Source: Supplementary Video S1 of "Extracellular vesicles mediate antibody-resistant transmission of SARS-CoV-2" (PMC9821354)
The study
The authors express the SARS-CoV-2 envelope protein (called 2-E), which forms a pH-sensitive cation channel, in cultured cells, and also infect cells with the virus, to learn what each does to the host cell.

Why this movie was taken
It is part of the basic description of cells after 2-E transfection. The cells are Vero E6 (monkey kidney epithelial line), transiently transfected with a plasmid for 2-E tagged at its C-terminus with mCherry. Red is 2-E-mCherry; grey is bright field; the two are overlaid in a single panel. Not every cell need express the plasmid. Live imaging on a Leica SP8 STED confocal microscope; a 100x oil objective is given for this type of experiment. The supplement says images were taken from 12 to 26 h after transfection, every 30 s; the file has about 451 distinct frames, fewer than that implies, so the real time per frame is unsure. No clock or scale bar is visible in the first and last frames.

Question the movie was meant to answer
How do cell shape and the distribution of the red 2-E signal change, if at all, over the hours after transfection?

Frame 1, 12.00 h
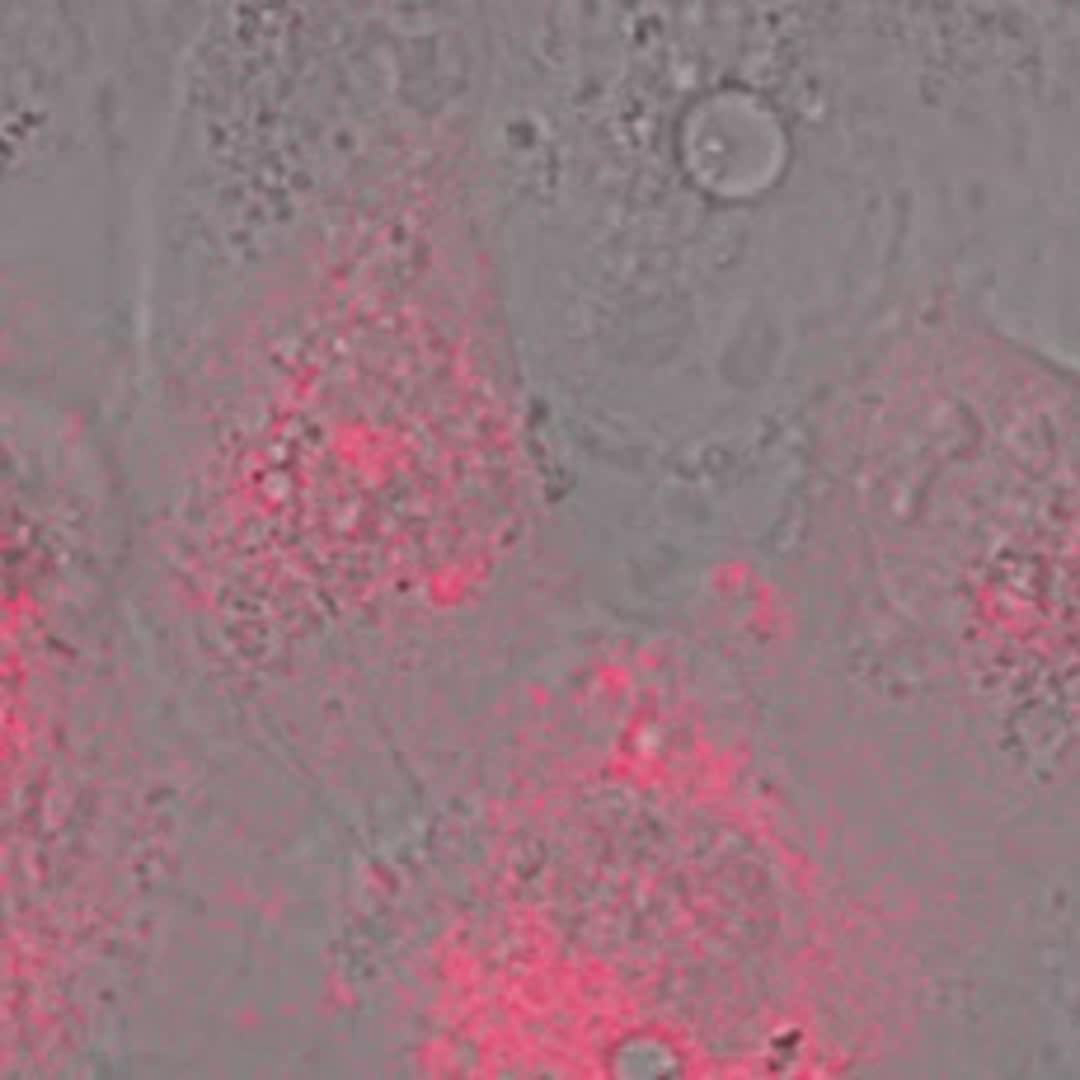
Vero E6 cells are flat kidney epithelial cells that here form a nearly continuous sheet, and some of them have been made to produce one viral membrane protein. In other work, coronavirus E is a small single-span protein made at the ER and held largely in the ER-Golgi region, where it assembles into a channel. Tag position matters: N- or C-terminal HaloTag fusions of E stayed in the ER, because the C-terminus carries its ER-export signal (PMC10990277), so this C-terminal mCherry fusion may travel less far than native E. A cation channel that senses pH could alter the ion balance and acidity of secretory or endolysosomal compartments, and so their volume and trafficking. The movie asks whether making it changes cell shape or where the protein sits.

At 12 h several cells already express 2-E-mCherry at very different levels, as expected from unequal plasmid uptake, while the upper neighbours carry little or none and serve as internal comparisons. The protein is mostly inside the cells: a fine reticular or granular haze, probably ER, plus denser clusters near the cell centre that could be packed ER, Golgi or endolysosomes, though no organelle marker tells them apart. No bright rim marks the cell surface. Expressing cells remain spread and attached, without obvious rounding or blebbing. One large, clear vacuole-like sphere lies over an unlabelled cell and another in the brightest cell, so such spheres cannot yet be attributed to 2-E.

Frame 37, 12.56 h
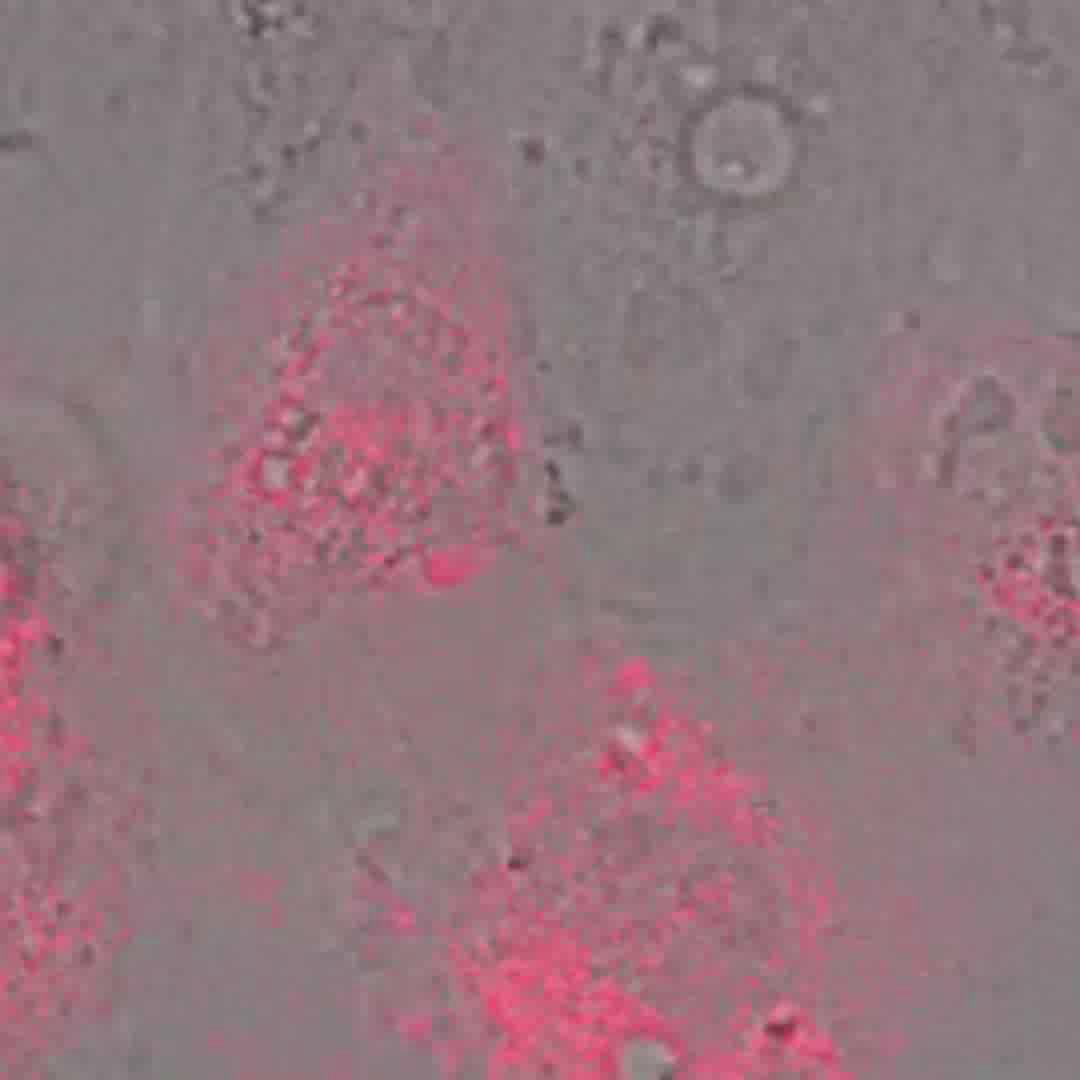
The 2-E-containing membranes are being rearranged while the cells themselves stay spread and attached. In the brightest cell, a small peripheral cluster of 2-E-mCherry stretches into a streak, compacts again, then breaks into fainter puncta nearer the main perinuclear mass and is no longer distinct by 12.56 h. Changes within minutes suggest membrane carriers moving on cytoskeletal tracks, probably microtubules, rather than new synthesis. Its path is not steadily inward, so return and fusion with the central pool is only one reading; dispersal or leaving the focal plane would look similar.

The larger pools are steadier: 2-E stays dense on opposite sides of the nucleus in that cell, and the compact deposit at the edge of the tapered cell persists. There, 2-E now outlines small clear vesicles more plainly, but a focus shift in the last frame also sharpens granules and hides borders, so swelling is unproven. The large sphere in the unlabelled cell barely changes.

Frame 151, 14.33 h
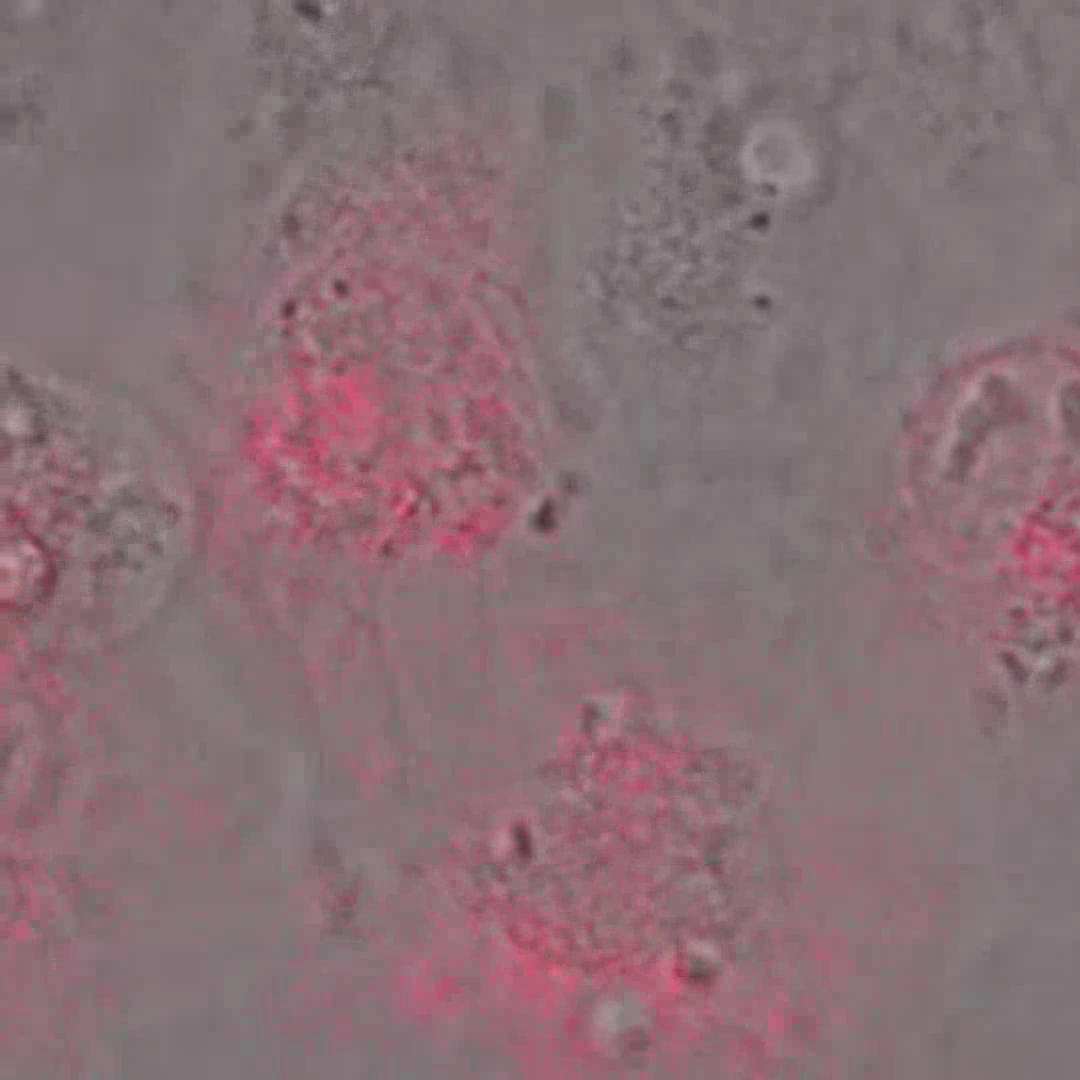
The tapered cell probably draws its thick, granular cytoplasm toward the nucleus while its thin margin stays spread. Through 13.56 h its granular base reaches as far beyond the edge deposit as it did at 12.9 h; by 13.87 h that distance has fallen by about a third. Actomyosin contraction could do this, although a change of focal depth may exaggerate it. The thin straight strands below the base were already there at 12.00 h, so they are more likely stress fibres or membrane folds than retraction fibres left by this movement.

2-E-mCherry loses its sharp perinuclear patches: the patch at one pole of the brightest cell's nucleus and the tapered cell's edge deposit both weaken. The signal falls in abrupt steps near 13.1 and 14.05 h in all expressing cells together, which fits focus rather than dispersal or loss of protein. The coarse granularity in the brightest and unlabelled cells, the smooth outline over the cell beside the tapered one and the smaller-looking clear sphere are seen in the shifted planes too, so they are probably also focal. The rimmed body in the far cell is probably its nucleus with nucleoli, not a rounded cell.

No expressing cell rounds, blebs or detaches, so the first two hours show at most a modest redistribution of cytoplasm.

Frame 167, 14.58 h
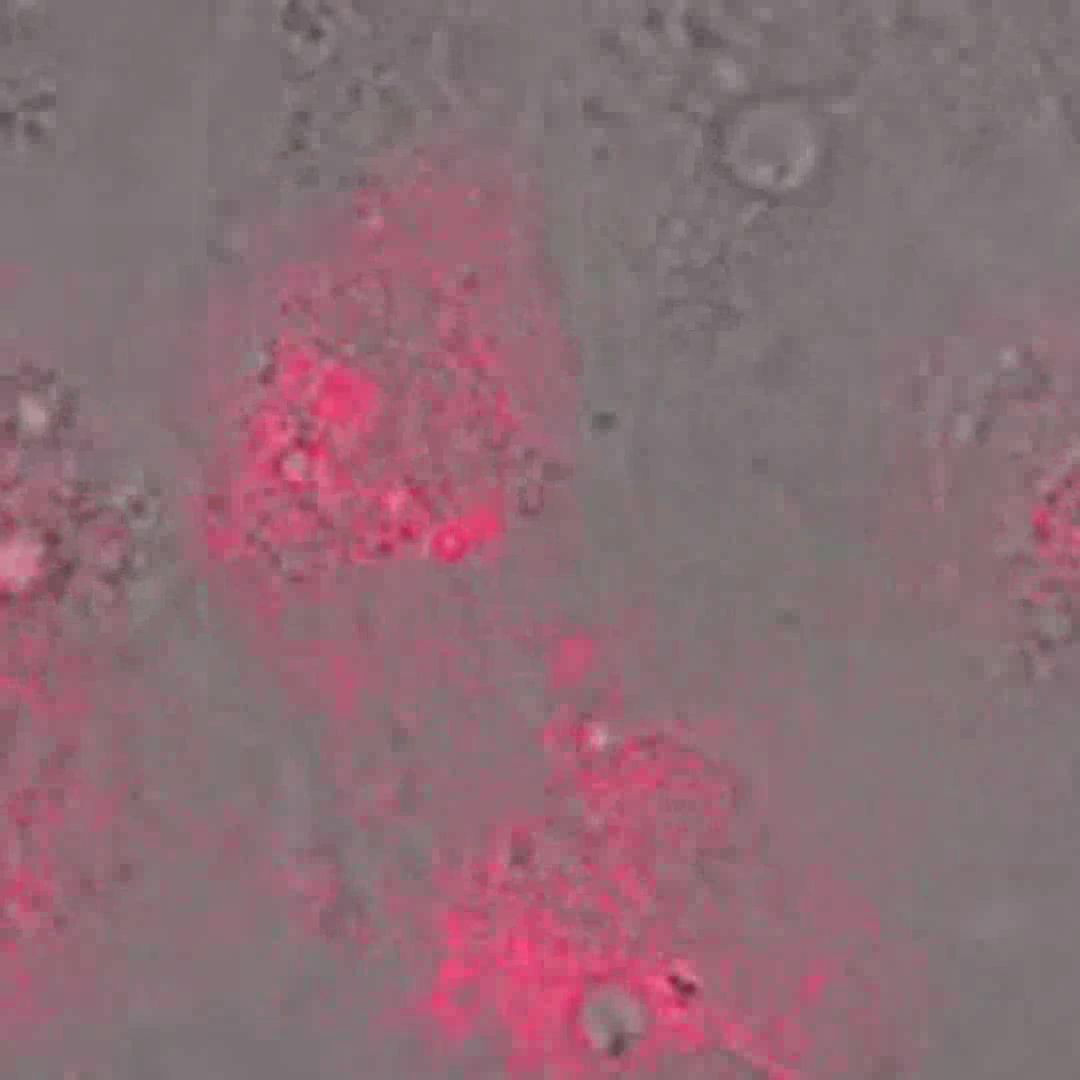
The cells probably changed little over these 15 minutes. From 14.33 to 14.54 h they hold their shape while 2-E-mCherry only dims slightly. Its abrupt recovery at 14.58 h, with simultaneous changes in the unlabelled cell, fits refocusing, not a burst of synthesis.

The restored plane shows that the 2-E-rich membranes were still there. The tapered cell keeps its compact perinuclear mass and edge deposit, and the brightest cell keeps its dense pool around the clear sphere. In this plane the tapered cell's granular base reaches only about half as far beyond the edge deposit as it did near 12.9 h, so part of the inward shift of thick cytoplasm was real. Faint 2-E still extends below the base, so the thin margin stayed behind and the cell remains spread.

In that edge deposit, 2-E rings a small clear lumen, suggesting it sits in the membrane of a vesicle, perhaps a dilated ER, Golgi or endolysosomal compartment. Ion-driven swelling is possible, but the ring may simply have been out of focus before.

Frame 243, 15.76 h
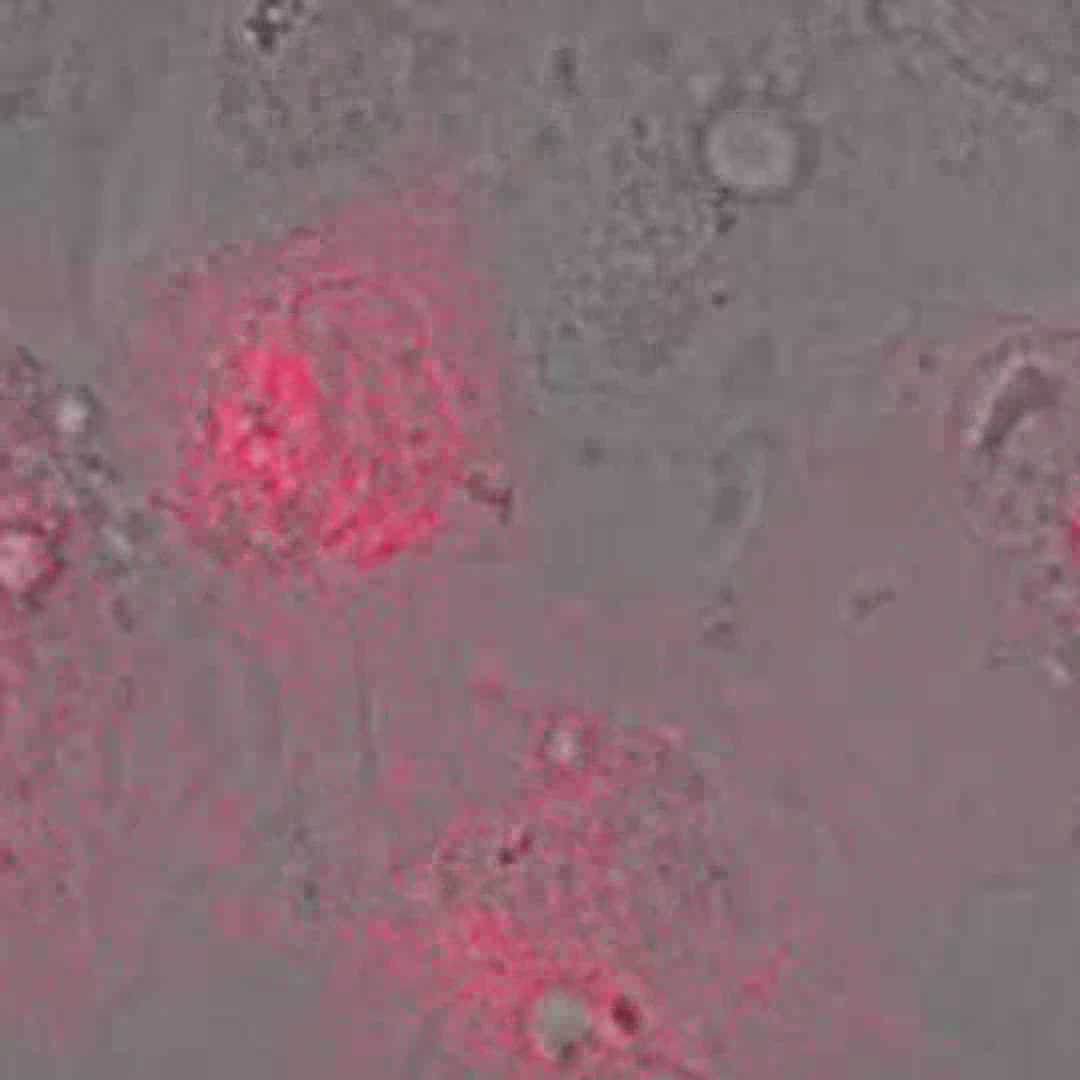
The tapered cell and the brightest cell shift slowly in the same direction while 2-E stays held on internal membranes. Mostly after 15.1 h, both move toward the tapered cell's labelled neighbour by about a quarter of a nuclear width; the sphere of the unlabelled cell moves about half as far, the neighbour's own vesicles hold their place, and the far nucleus edges slightly the other way. Stage drift alone would not give such unequal movements, so the cells probably slide a little within the sheet. The tapered cell remains spread, without rounding or blebbing.

Inside it, the perinuclear mass travels with the cell, and a faint 2-E outline now traces the nucleus. This fits ER continuous with the nuclear envelope, while the denser pool could be packed ER, Golgi or endolysosomes. The edge deposit loses its clear lumen by about 15 h, becomes a solid band, then looks streaked at 15.76 h. The vesicle could have collapsed, fused or left focus, but it is not swelling steadily.

Thin strands still cross the faintly labelled cytoplasm below the cell, as expected of stress fibres or membrane folds. The brightest cell's large sphere barely changes; its late dimming may be focal.

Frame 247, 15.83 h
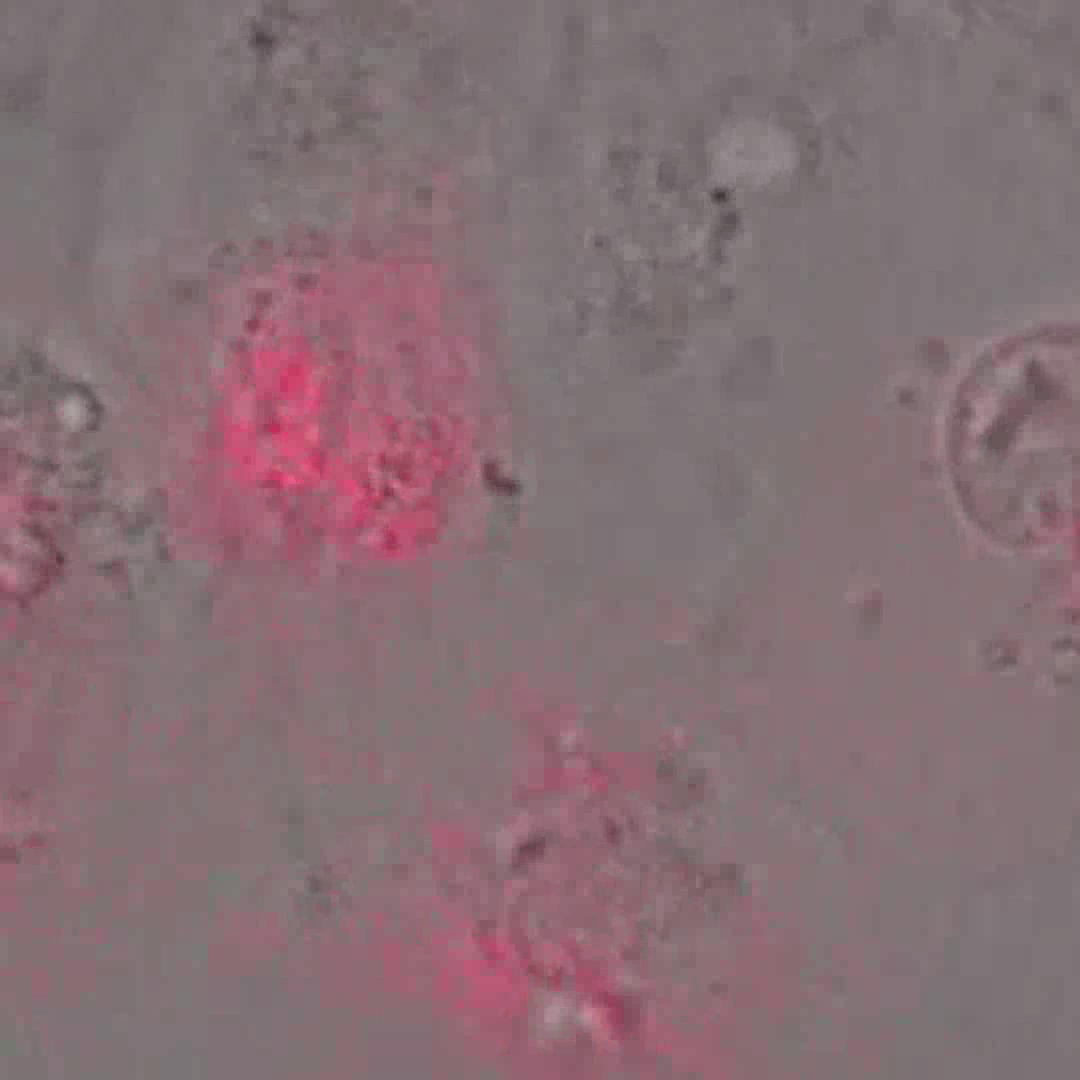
The cells probably did not change in these few minutes: 2-E-mCherry almost vanishes from every expressing cell at once and is back by 15.83 h, while the unlabelled cell and its sphere blur too. That fits a focus jump, not loss and resynthesis of protein, and focus settles at a slightly different depth.

The new plane gives a rough view of how 2-E is layered. In the tapered cell the dense perinuclear mass and edge deposit persist, while the fine haze in the spread margins and the nuclear outline fade. Probably the ER-like pool lies in the thin, flat cytoplasm and the compact pools occupy the thicker cell centre. The edge deposit now surrounds small dark granules, perhaps endolysosomes or lipid droplets, so its earlier lumen, band and streaks may be different depths of one cluster.

In the far cell, a sharp envelope encloses dark nucleolus-like bodies, strengthening its reading as an intact nucleus. No cell rounds or detaches.

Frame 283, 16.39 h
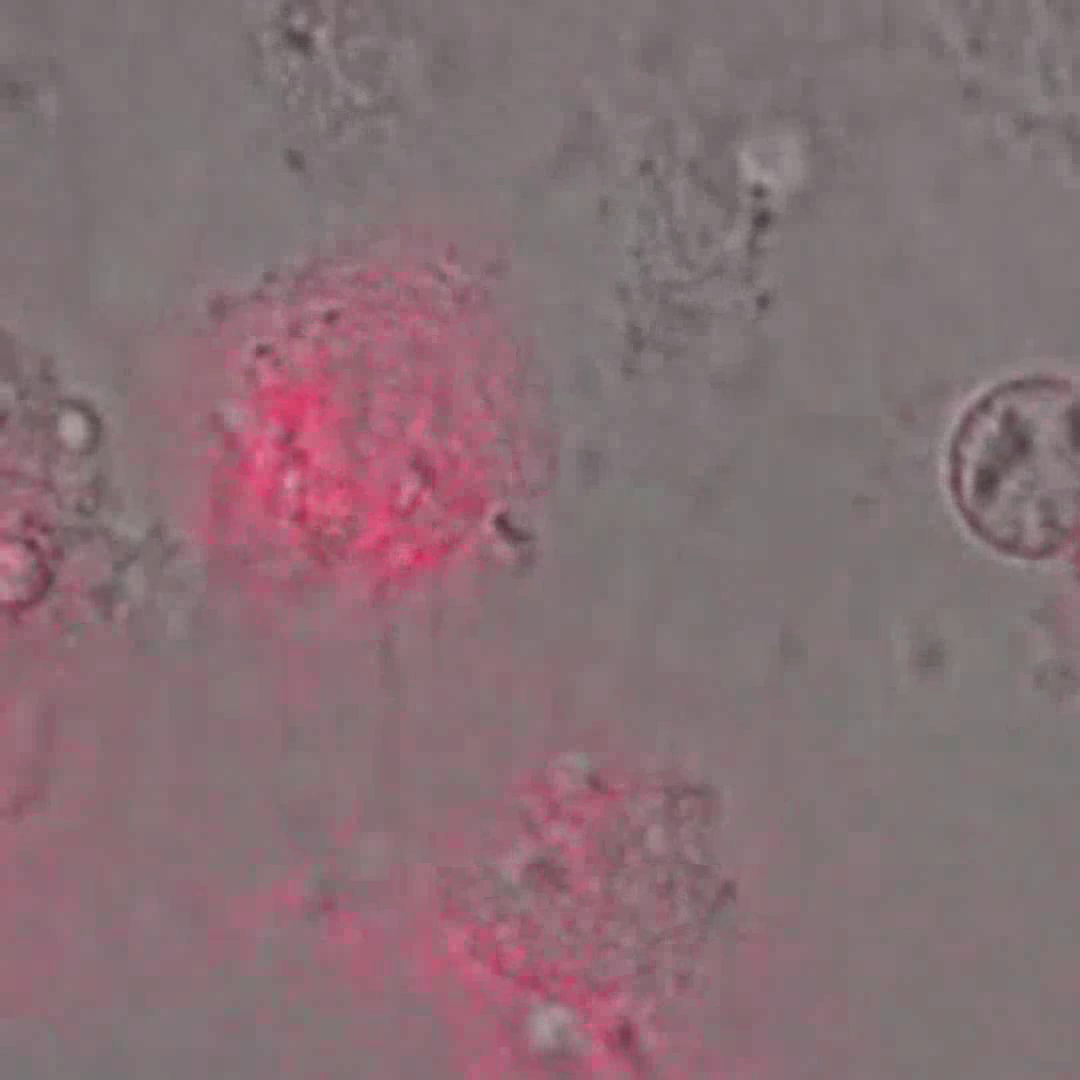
The far cell appears to collapse abruptly, the first sign of serious injury in this movie. Until 16.20 h its nucleus is large and sits in a thin sheet of cytoplasm with faint 2-E. By 16.29 h the nucleus is rounder, roughly a fifth shorter and sharply rimmed, still with its nucleolus-like bodies, and the surrounding haze and faint cell edge have gone. Signal dips everywhere at 16.29 h, suggesting a focus change, but the other cells recover by 16.39 h and this one does not.

Rapid nuclear shrinkage with loss of spread cytoplasm suggests dying, by lysis or sudden detachment of its margin; the "intact nucleus" reading no longer implies a healthy cell. Ion imbalance from 2-E could contribute, but weak expression here and imaging stress leave the cause open.

The tapered cell stays spread and keeps shifting. Its two dense 2-E pools now look joined in a crescent, perhaps membranes merging or simply another focal depth.

